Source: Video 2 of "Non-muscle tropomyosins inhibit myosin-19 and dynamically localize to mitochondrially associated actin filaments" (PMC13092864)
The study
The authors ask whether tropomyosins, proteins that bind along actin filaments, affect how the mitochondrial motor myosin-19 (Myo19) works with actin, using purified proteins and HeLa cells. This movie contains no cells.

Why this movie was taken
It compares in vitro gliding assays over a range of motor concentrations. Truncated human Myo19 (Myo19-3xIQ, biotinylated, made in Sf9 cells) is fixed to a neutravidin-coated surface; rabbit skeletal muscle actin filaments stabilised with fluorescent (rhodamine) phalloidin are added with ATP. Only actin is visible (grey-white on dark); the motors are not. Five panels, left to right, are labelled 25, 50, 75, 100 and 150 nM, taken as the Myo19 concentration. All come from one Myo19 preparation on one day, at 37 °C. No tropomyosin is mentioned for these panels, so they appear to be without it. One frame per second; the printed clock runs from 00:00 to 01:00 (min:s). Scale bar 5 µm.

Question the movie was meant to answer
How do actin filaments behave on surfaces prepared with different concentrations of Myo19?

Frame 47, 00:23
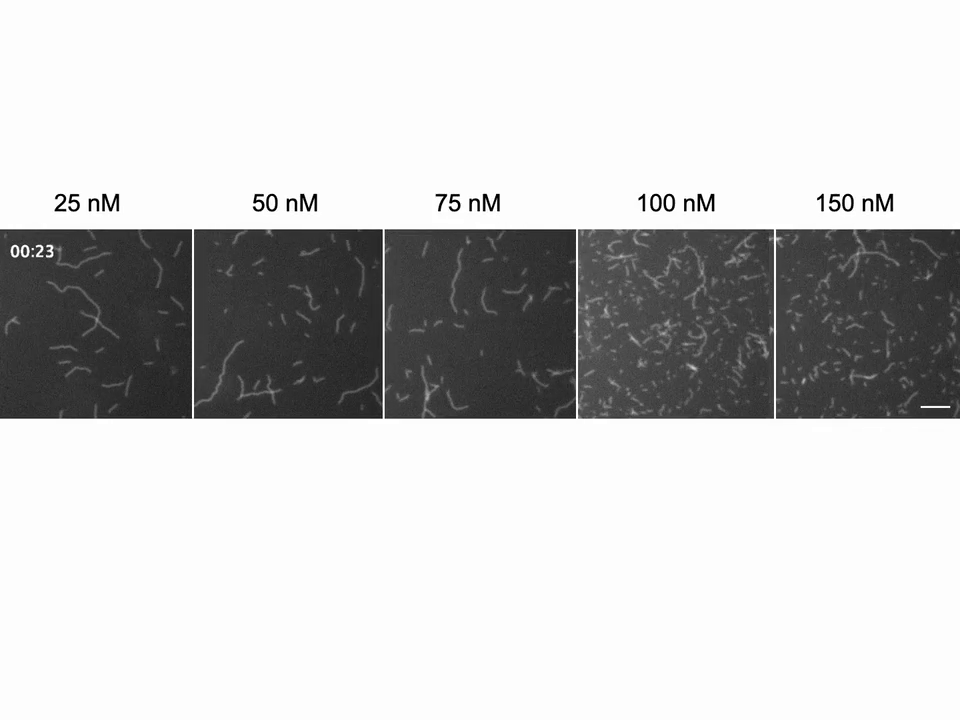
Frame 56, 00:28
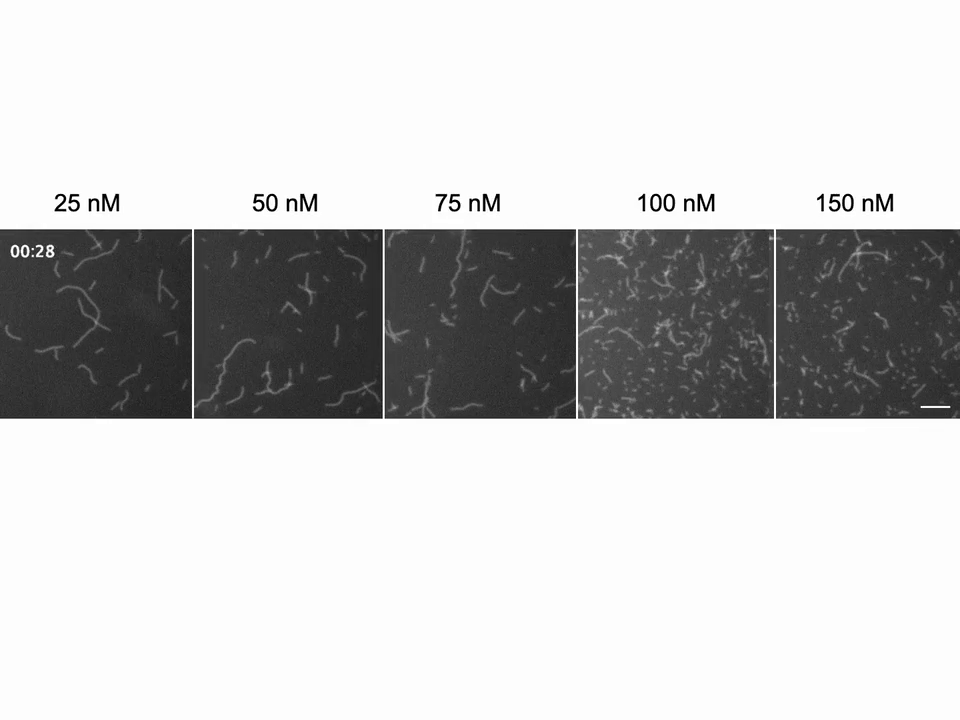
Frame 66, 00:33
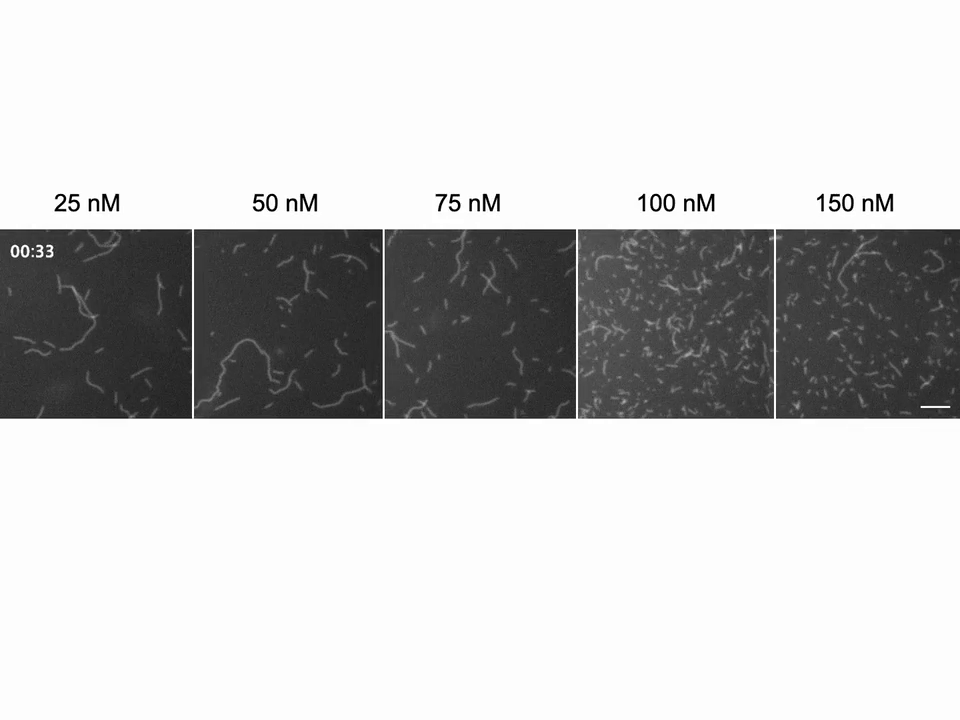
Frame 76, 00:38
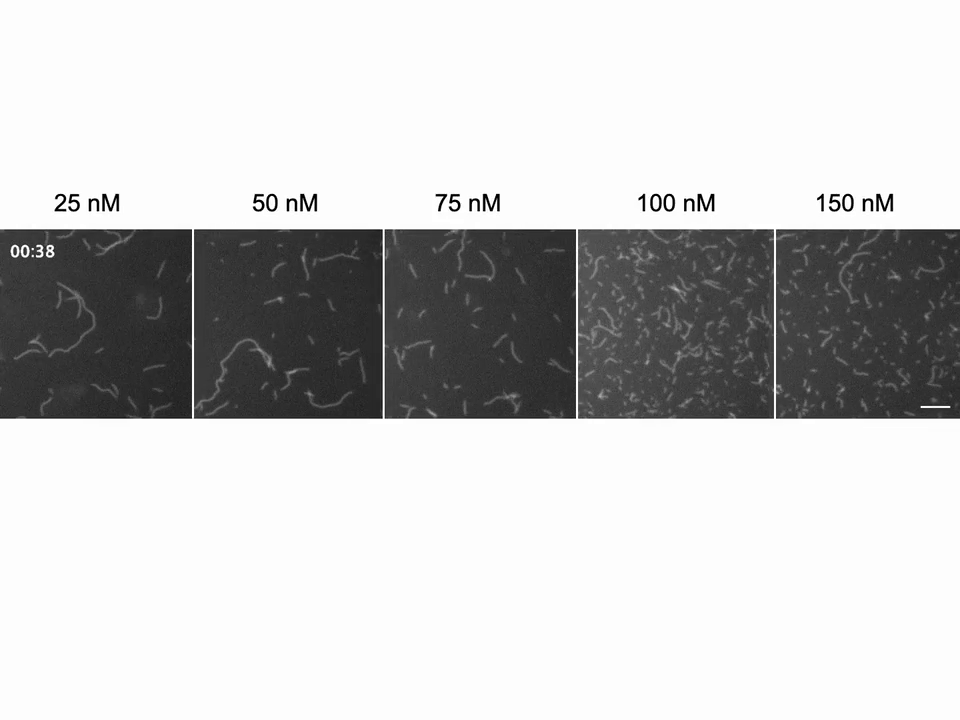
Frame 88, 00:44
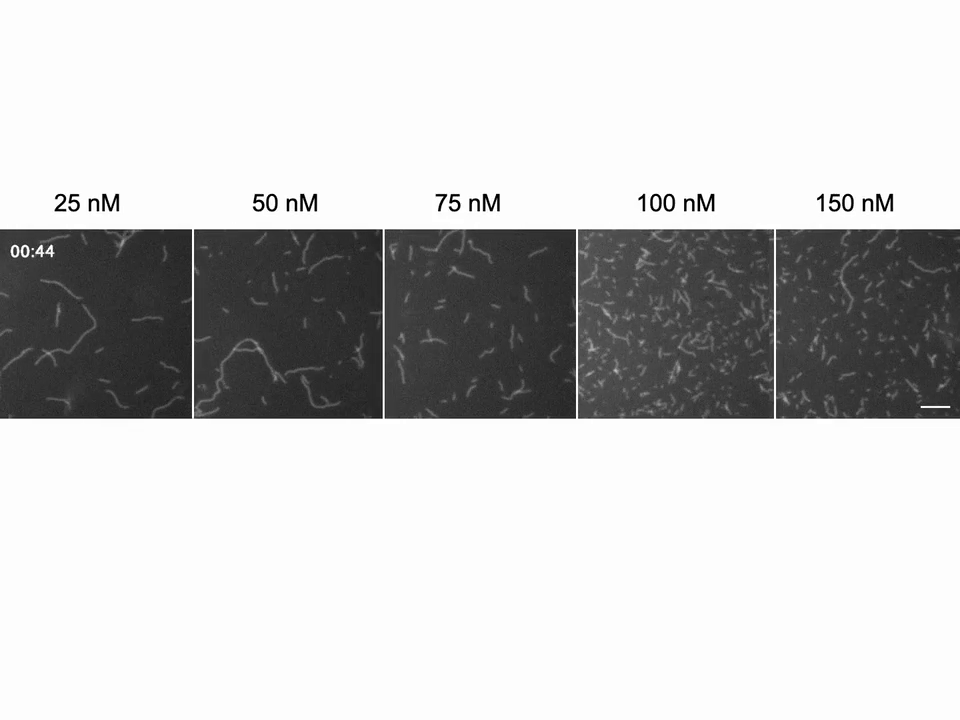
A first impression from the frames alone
A long filament that lands on the densest Myo19 surface survives about 38 s of gliding, while nearly all its neighbours are already 1-2 µm pieces. Seen: the strand is blurred at 00:20, sharp by 00:22, and still one long arc (very roughly 10 µm by the scale bar) at 01:00, after gliding at about 0.4 µm/s through bends and crossings. This is an accidental pulse-chase: actin still free in solution includes at least one long filament, and 150 nM Myo19 does not shred it quickly. Inference: either the short population was made slowly during incubation before recording, or by a different event such as rigor-to-ATP start-up, flow or landing, or it was short when loaded. This complicates a simple reading that abundant motors continuously shred actin. It is one filament, so it bounds the rate only loosely.

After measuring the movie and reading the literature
Long actin filament survives on densest Myo19 surface
One 10-micrometre actin filament landed on the surface made with the most myosin-19 and glided for about 38 seconds without breaking, which slow, random breakage over the minutes before filming would also allow.

What could not be tested comes first: nothing was filmed from ATP addition and starting lengths at 150 nM are unknown, so the cause of the short filaments is inferred.

The filament is real. A blurred arm appears at 00:20 in the 150 nM panel, and by 00:23 a strand of about 10.4 µm is in focus. In 22 traced images it stays at 9.8-11.3 µm once in focus, without a gap, and its rear follows its own track within 0.1 µm. It is one filament moving at about 0.35-0.4 µm/s, like its short neighbours. A piece leaving its tail at 00:32 was a short filament crossing it: it was present beforehand, moved steadily and gained no length. Loss of up to 1 µm at an end cannot be excluded. Neighbouring segments have a median of about 1 µm.

This is one landing event. Of three long filaments followed in the panel, two survive and one probably breaks at its kink at 00:18-00:19. That break is judged from shape; a brightness trace through the kink shows no gap, because the two ends lie side by side.

Does survival conflict with motors shredding actin? The long filaments give about 900 µm·s of gliding with one probable break, 0.0011 breaks per µm per second, with an interval up to 0.006. Chambers stood 2 min with ATP before filming. Falling from the 25 nM mean length to the 150 nM mean in that time needs about 0.003, at which this filament would last 38 s one time in three. So only fast shredding, above about 0.008, is excluded by this filament.

One measurement does not help my reading. Mean length at 150 nM falls during the movie at one threshold but not clearly at a stricter one, and 75 nM shows a similar fall. Continuing shredding during this minute is suggested, not shown. I hold slow random breakage, largely before filming, at about 70%; an early start-up event or short starting actin remain open.

The legend of Video 2 already reports shredding at high motor concentration. Figures 1-3 and the text read give no breakage rate. For skeletal heavy meromyosin, stochastic breakage at bends over about 5 min is known (PMC4995457), as is a rise in filament number with time (PMC7948409). Video 1 shows another long filament gliding, at unstated motor concentration. What remains new is a loose bound for Myo19 from one field.

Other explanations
1. An early event (landing, flow shear, start-up) makes most short pieces, with little breakage later: about 20%. For: 2 of 3 long filaments survive, and the in-movie decline is not robust. Against: actin and ATP are added together, so no planned rigor step; one probable break is seen.
2. Actin already short when loaded in this chamber: about 10% as sole cause. Against: longer filaments at 25-75 nM on the same day; chamber-to-chamber handling is untested.
3. Chain of overlapping pieces: under 3%; continuous intensity and track-following speak against it.
4. Fragment loss at s31-32: under 5%; the piece was a passing filament. Loss of under 1 µm at an end is not excluded.
5. Splice or repeated-frame artefact: rejected; regular frame doubling only.
6. Locally sparse or inactive motors: untested; its speed is ordinary for the panel.
The percentages of 1 and 2 and the best explanation are judgements.

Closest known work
Nearest: PMC4995457 (passages opened). Skeletal HMM gliding: filaments of 5-10 µm break stochastically after ATP, most within 5 min; length falls with HMM density; breaks follow a kink at a bend. Same: stochastic breakage over minutes, kink. Differs: class II motor, actin bound before ATP, other buffer and temperature.
PMC7948409 (passages opened): HMM raises filament number with time without gelsolin. Density had negligible effect in one of its experiments.
PMC9929473 (passages opened): Myo19 gliding at about 0.36 µm/s; no fragmentation found in the passages read.
PMC3545444, PMC7522023: seen only in search results.
Left as new: a loose bound on the rate for Myo19 from one field.

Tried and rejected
First crop covered only the lower panel. Fragment loss at s31-32 rejected. Separation of the older filament from strands above it at s2-3 could be a break or the end of an overlap; not counted, and counting it would raise the rate. The gap test through the kink did not show the break at s18-19. My earlier use of the falling mean length as support was narrowed: it is threshold-dependent and similar at 75 nM. The 100 nM panel was too crowded to score breaks.

